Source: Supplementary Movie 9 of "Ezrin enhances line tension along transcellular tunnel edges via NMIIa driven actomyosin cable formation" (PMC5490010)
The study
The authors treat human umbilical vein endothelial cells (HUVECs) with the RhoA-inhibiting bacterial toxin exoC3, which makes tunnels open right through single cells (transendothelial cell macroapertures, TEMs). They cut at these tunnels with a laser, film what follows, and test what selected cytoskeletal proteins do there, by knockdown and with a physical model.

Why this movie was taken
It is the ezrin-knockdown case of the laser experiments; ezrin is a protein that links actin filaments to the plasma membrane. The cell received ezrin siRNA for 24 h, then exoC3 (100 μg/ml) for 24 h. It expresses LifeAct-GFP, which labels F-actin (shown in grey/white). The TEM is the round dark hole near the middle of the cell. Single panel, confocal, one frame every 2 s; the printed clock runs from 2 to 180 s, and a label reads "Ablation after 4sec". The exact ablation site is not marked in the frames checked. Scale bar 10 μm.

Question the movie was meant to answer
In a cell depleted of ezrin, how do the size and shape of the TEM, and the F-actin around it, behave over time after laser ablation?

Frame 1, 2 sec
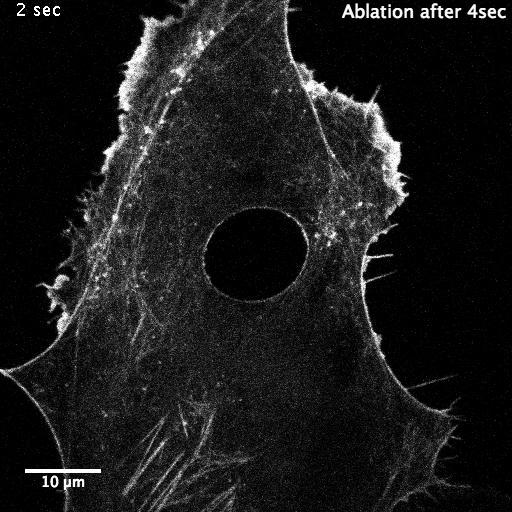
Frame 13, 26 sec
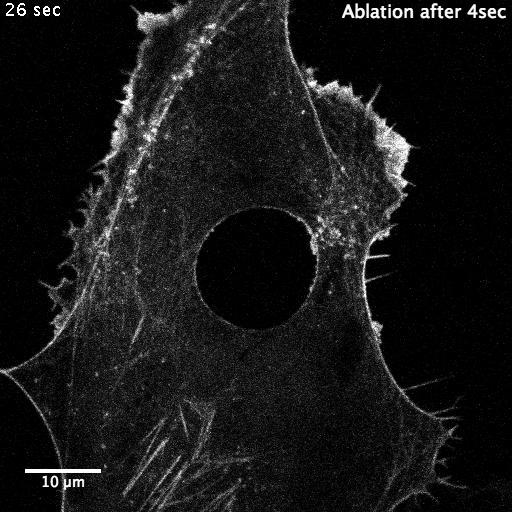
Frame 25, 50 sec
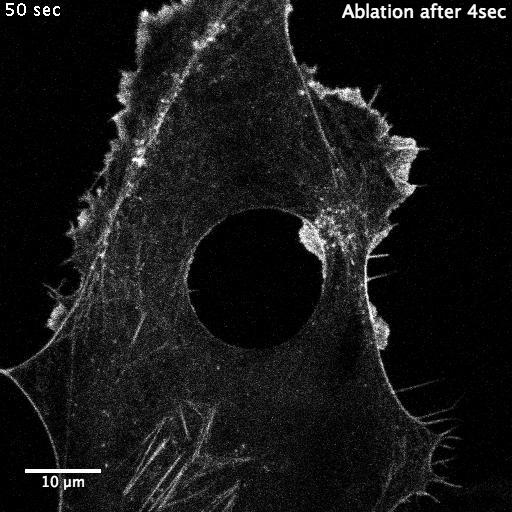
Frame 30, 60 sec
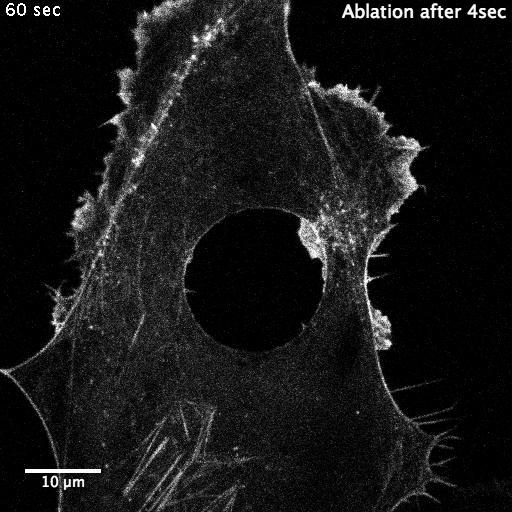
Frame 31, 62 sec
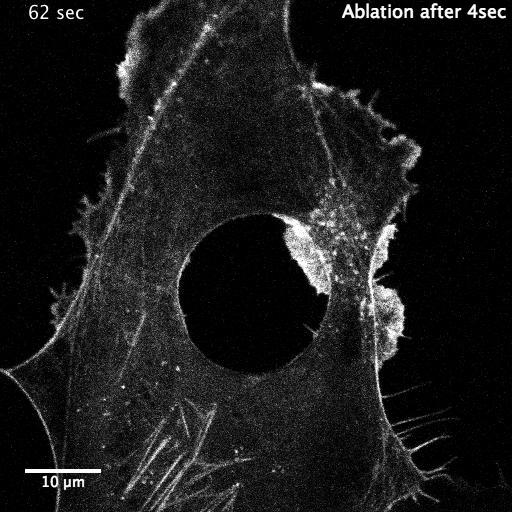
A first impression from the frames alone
One thinly reinforced rim never retreats and later drifts inward, while an equally thin rim moves more than 10 μm. Seen: the end away from the bundles carries only a faint LifeAct line, yet it stays almost in place after the cut and drifts inward by about 1 μm or more late on. The far end, with similarly faint F-actin, retreats by well over 10 μm. F-actin level at the rim therefore does not predict which part yields. Inference: the rim may stop where the cell thickens. The dim area next to the stationary rim could be the nucleus or perinuclear body, which a dewetting hole would not easily enter.

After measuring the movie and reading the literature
The still rim is opposite the laser cut
One side of the tunnel stays put while the other retreats mainly because the laser cut was made on the retreating side, a behaviour the paper itself reports for all its cut tunnels.

The first reader saw a tunnel whose upper rim hardly moves while the equally faint lower rim retreats far, and suggested that a nucleus or thick zone holds the upper rim. The decisive test, a cut on the upper rim with a nuclear marker, cannot be run on these movies. What can be tested favours a simpler cause.

The movement is real. The top shifts by less than 0.1 µm over frames 2-30 while the bottom retreats 7.1 µm. LifeAct is similar at the two ends in frame 1 (39.2 and 35.3). But frame 2 alone, missing from the stills, carries a triangle on the bottom rim, the laser mark shown again in Fig. 5d. The rim that yields is the one that was cut.

Direction follows the cut in 3 of 3 tunnels with a known site: this one (cut at 74°, hole centre shifts toward 84-93°), Movie 7 (211°; 196-215°) and Movie 3 middle. In each the opposite arc moves little (here at most 0.17 µm). Movie 4 is lopsided too, but its site is unmarked. Whole-rim ablation opens nearly evenly; an off-rim cut gives mostly a sideways shift. The paper states the rule: 'All tunnels enlarged in the direction of the cut', with a fixed far rim drawn in Fig. 2a.

Some results go against a pure cut account. After the first seconds, directions with brighter rims move less (rho -0.41, frames 8-30), so LifeAct is not irrelevant. Bottom-only retreat also lasts to about frame 60. I first put this down to slow cable repair without ezrin, but Fig. 6e shows faster actin recovery; a thinner, less stable cable (Fig. 5g) is what the paper supports. And in 2 of 2 uncut phase movies, a hole rests against perinuclear granules, so thick cytoplasm may limit tunnels in general. It is not shown here: there is no nuclear or volume marker, and Movie 7's hole passes beyond a dim area within 20 s, so dimness is a poor guide.

The inward drift is mixed. The upper rim jumps 0.79 and 0.33 µm at frames 30/31 and 60/61, probably unrecorded gaps; it moves back outward about 0.9 µm between them, then inward about 1 µm in the last minute. Bundles stay fixed, so it is not stage drift.

Seen: the asymmetry and its match to the cut. Inferred: tension on a severed cable as cause, which LifeAct cannot measure. The finding is ordinary and already in the source.

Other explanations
1. Thick or nuclear zone pins the top rim (first reader). For: a dim patch above the rim (17.7 against 21.1 grey levels just beyond). In uncut tunnels, holes stop against the perinuclear granules: the large hole in Movie 8 and one in Movie 1, which bends around the granules; 2 of 2 phase movies by eye, no rate measured. Against: no nuclear or volume marker here. In Movie 7 the cut tunnel opens past the original edge of a dim LifeAct area within 20 s, so 'dim' need not mean 'barrier', though cytoplasm may have been pushed aside. An even dimmer patch lies right of the bottom (10.7). Sole cause about 0.03; contributor to the lasting asymmetry about 0.25.
2. Pre-existing rim F-actin difference. For: rho -0.41 in frames 8-30. Against: top and bottom overlap in frame 1, rho -0.11 at first. Main cause about 0.03; it may modulate side-wall speed.
3. Stage drift or focus. Against: bundles and corner static to 0-1 px. About 0.01 for the asymmetry; jumps at the joins do inflate the inward drift.
4. Adhesion differences: bundles at lower left later catch the rim; cannot explain the initial direction. About 0.03.

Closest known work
PMC5490010 (source; passages and all six figures opened): same cell, same cut, same directional widening stated as a rule. Left over: local rim speeds, the outward-then-inward movement of the far rim and the frame jumps, which are details of one cell.
PMC10959525 (eLife 2024, passages opened): lower mean cell height goes with more tunnels; says cable assembly dominates after ablation. Differs: whole-cell height, no stationary rim or nucleus.
No paper on rim pinning by the nucleus found in five open-licence title/abstract searches.

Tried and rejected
Stage drift (bundles and corner static). Rim LifeAct as sole predictor. 'Slow actin repair without ezrin' dropped after Fig. 6e. Texture shift failed on a library argument, redone; cytoplasm above the rim moves, but the match is flat-peaked and weak. Top edge at cols 250-260 after frame 70 rejected (lamellipodium). Fits toward the right and mask area/aspect ratio after frame 30 not used. Movie 3 middle frame 8 and Movie 7 frame 90 fits leaked. Movie 3 top: far side -1.6 to -1.9 px, near side +2.8 to +6.1 px, read as shift, not widening.

